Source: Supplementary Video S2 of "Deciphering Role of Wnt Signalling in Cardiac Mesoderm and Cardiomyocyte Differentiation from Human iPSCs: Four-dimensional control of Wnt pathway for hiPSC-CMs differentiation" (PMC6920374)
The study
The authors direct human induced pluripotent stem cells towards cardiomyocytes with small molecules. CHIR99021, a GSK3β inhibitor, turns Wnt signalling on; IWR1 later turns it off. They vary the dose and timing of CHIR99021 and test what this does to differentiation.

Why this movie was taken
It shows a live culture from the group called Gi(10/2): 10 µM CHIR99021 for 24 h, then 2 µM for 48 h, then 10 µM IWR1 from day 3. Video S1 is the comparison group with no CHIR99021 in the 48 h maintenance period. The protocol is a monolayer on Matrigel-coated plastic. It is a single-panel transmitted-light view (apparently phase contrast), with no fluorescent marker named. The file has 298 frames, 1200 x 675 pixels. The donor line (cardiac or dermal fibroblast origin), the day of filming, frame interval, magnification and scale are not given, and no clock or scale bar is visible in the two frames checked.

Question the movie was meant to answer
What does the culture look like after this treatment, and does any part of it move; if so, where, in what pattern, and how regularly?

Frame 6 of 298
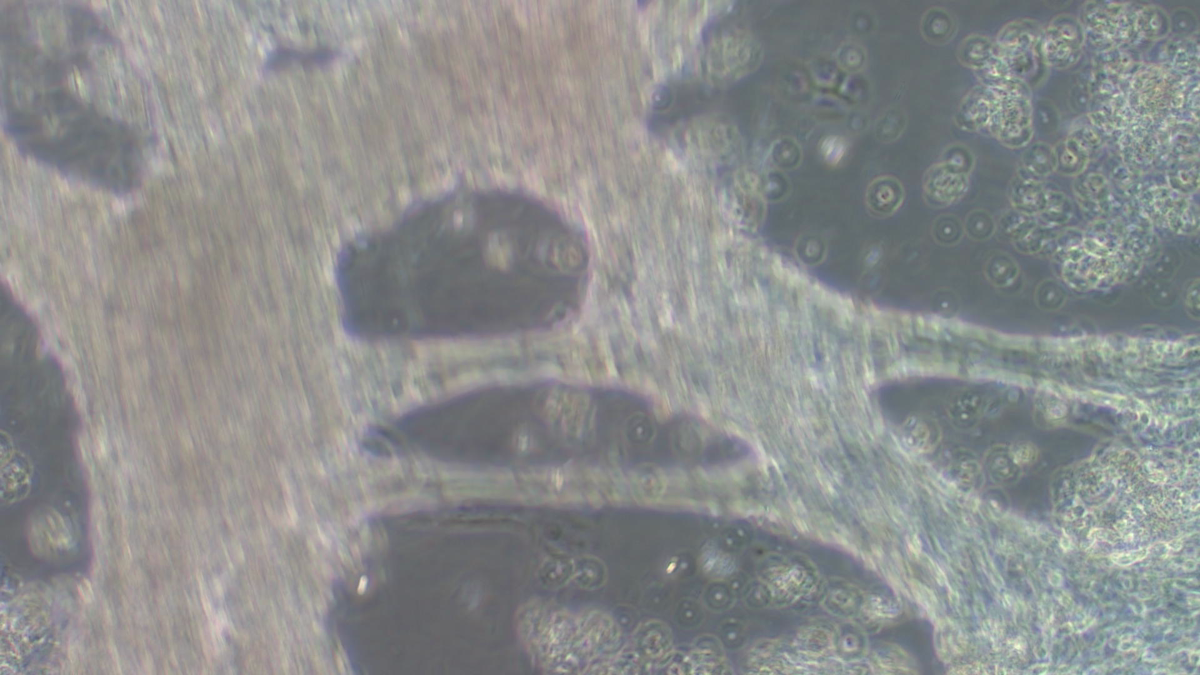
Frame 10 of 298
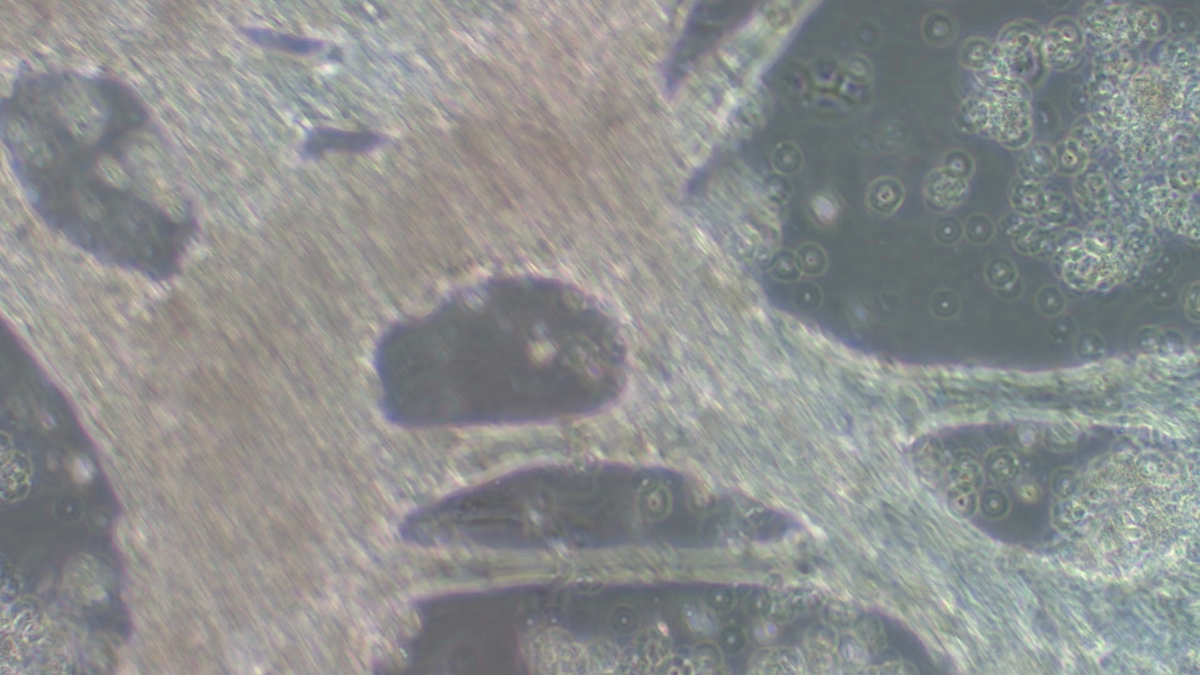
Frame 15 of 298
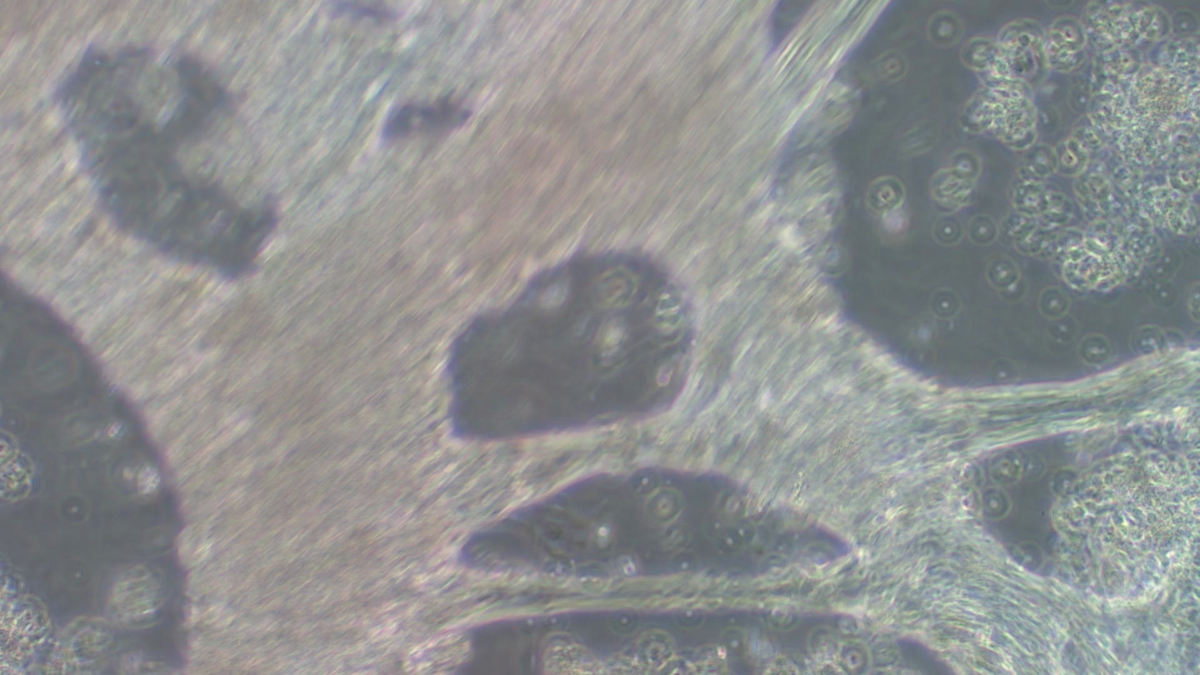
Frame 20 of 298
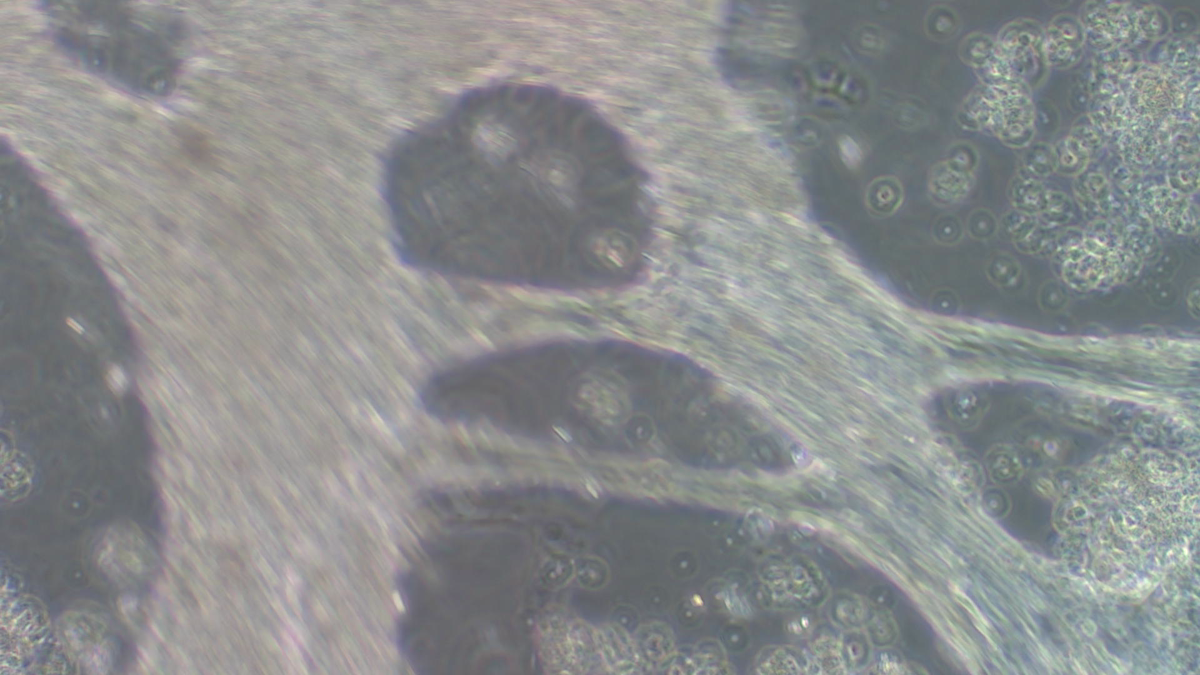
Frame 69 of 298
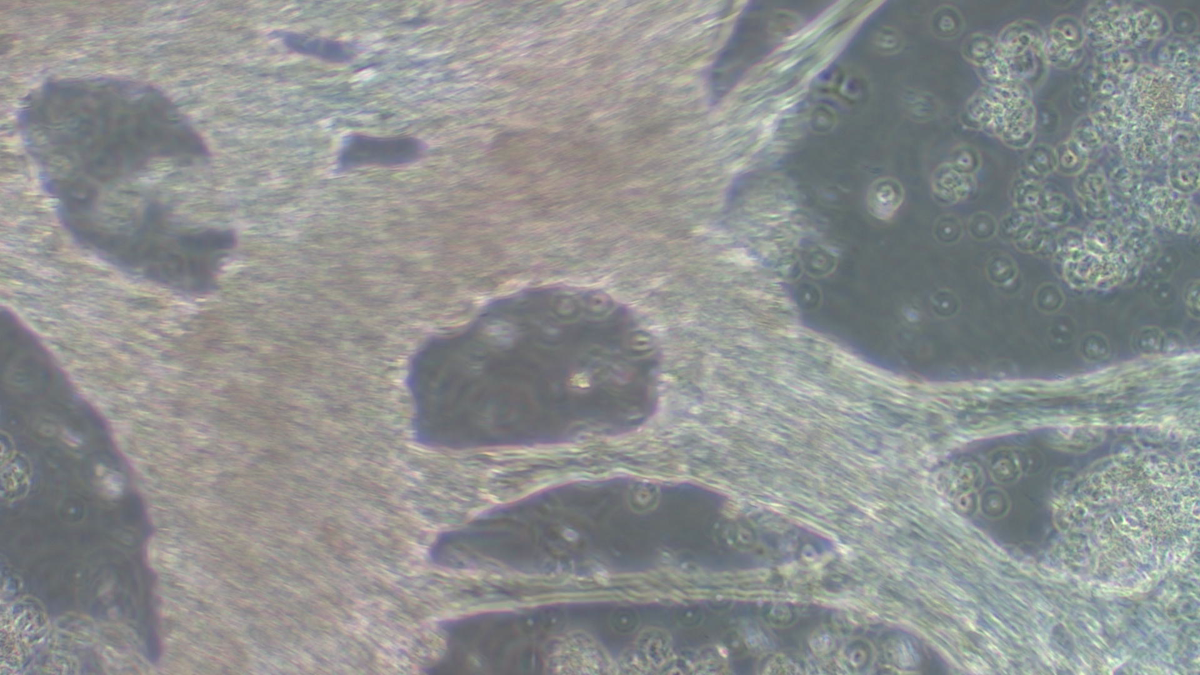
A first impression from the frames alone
A loose cell is carried by every beat but moves in one direction across the gap. The frames show one bright cell riding with the central gap through every loop while its place within the gap changes steadily. By eye it lies a little less than halfway down the gap at frames 6-10, about 60% down at 68-69, about two-thirds down at 102-125, about three-quarters down at 162-179, and more than four-fifths down at 218-272. It also moves slightly leftward. The notes recorded that it travels with the network but missed this ratchet-like net displacement. From established physics, an oscillating boundary can drive a steady secondary flow, and an asymmetric stroke can drag a weakly tethered body one way. I infer that the fast-up, slow-down beat turns cyclic motion into net transport. Sedimentation out of focus, slow release of a tether, or background convection could do the same.

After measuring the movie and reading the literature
Loose cells creep as heart sheet beats
In the openings of a beating sheet of lab-grown heart muscle, loose cells or debris do not merely rock back and forth but creep a little further with each beat, mostly upward in the right-hand opening and mostly downward in the left-hand one; whether the beating itself drives this was not tested.

The cause is untested: no movie shows this culture with beating stopped or paced, so drift per beat and drift per unit time cannot be told apart. My attempt to find where in the beat the net step falls also failed. And the one cross-movie prediction of a stroke-shape mechanism came out against it, as described below.

The observation itself is sound. A contractile net of heart-muscle tissue swings over cells that stay on the plastic, with a period of 18-19 frames. The bright body named by the first reader can be followed through 16 of 16 matched beats. Tracking at three phases gives the same drift, about 2 px left and 3.6-3.8 px down per beat, from about 48% to 83% of gap height. It moved right for the first few beats, so "one direction" holds for the vertical, with a single small reversal. The floor shifts by at most 0.25 px, so this is not the camera.

The body is not alone. With hand-seeded tracks, 4 of 4 bodies in the right opening go up and 3 of 3 in the left opening go down. Detection without seeding gives 6, 15 and 13 long tracks at three phases, where shuffled frame order gives about one. Right opening: 22 of 22 up. Left: 2 of 3 down. Bottom: 6 of 7 rightward. These repeat the same bodies and are not independent. Together they look like a counterclockwise circulation, the sense of the tissue's own looped path.

I think a mean flow driven by the beating tissue is the likeliest cause, at about 55%; background convection remains at about 30%. Rotating mean flow around a circularly moving pillar is known (PMC6316184). Unequal stroke speeds alone, as the reader proposed, would not transport anything in viscous flow. But the central gap does not fit the simple circulation: the named body goes down and left, and 2 of 2 unseeded tracks go left and up. In Video S3, whose stroke is much flatter, five tracks drift at about 3-6 px per beat, no slower than typical in this movie, with mixed directions. I therefore withdraw the idea that drift scales with the openness of the loop.

The paper says only that a beating sheet was seen; Figs 1-5 and the supplement show no motion analysis. The nearest biology opened is zebrafish pericardial fluid advection with floating cell aggregates (PMC4048602). What is left as new is a small measurement in one field. Beads plus blebbistatin arrest would settle it.

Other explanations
1. Background convection or residual swirl after handling, with the beat superposed: about 30%. For: would continue without beating, can have opposite limbs, fits S3 not scaling with the loop. Against: needs a roll on the scale of the field with the sense of the tissue path. Not excluded.
2. Sinking or rising in sheared flow: about 10% as main cause. For: P1 comes into focus as it moves. Against: settling alone does not send bodies opposite ways.
3. Tether release or crawling: under 5% in general, though possible for P1 alone or for slow tracks near 1-2 px/beat, some of which may be floor cells being nudged.
4. Identity switch for P1: under 3% (16 of 16 beats, three phases). For unseeded tracks, shuffling predicts about one false track per phase.
5. Camera drift or phase-sampling error: under 1% (floor shift at most 0.25 px; agreement of phases).

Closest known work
PMC4048602 (opened), nearest biology: zebrafish; discusses the reported heartbeat-induced pericardiac fluid advections, disputes that they are needed for proepicardial clusters, and sees free-floating cell aggregates in the pericardial space. Same: beating heart tissue, moving fluid, loose cells. Differs: closed embryo cavity; no per-beat net drift around a cultured sheet.
PMC6316184 (opened), nearest physics: circular vibration of a micropillar gives a circularly rotating mean flow with Stokes drift of tracers. Same: looping solid and net tracer drift. Differs: rigid, piezo-driven; the sense of rotation relative to the loop was not read there.
Abstracts only: PMC13641946, brain pulsation and steady streaming; PMC7308311, arterial pulsation oscillates but does not pump directionally, a caution here.
Left as new: only the measurement of net per-beat drift of loose bodies in openings of a beating hiPSC-cardiomyocyte sheet. Eight searches did not return it; they cover titles and abstracts of open papers only.

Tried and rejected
Identity switching and camera drift were rejected. A single uniform current was rejected by opposite senses. My earlier claim that S3 drifts more weakly because its stroke is flatter rested on one rod and is withdrawn after a check. My earlier claim of clockwise motion inside the central gap is withdrawn: it was by eye, and 2 of 2 unseeded tracks there go left. Seeded trackers B1-B3 in the bottom opening failed (jumps), R5 had 3 points and went down-left, and L3 in a check jumped to L1 (re-seeded); first floor trackers in a check were poor. Frame-by-frame tracking of R3 failed. S3 gap segmentation failed in 75 frames and was replaced by template matching at 4 px resolution. The S3 rhythm disturbance near frames 129-145 is too brief to act as an arrest control.

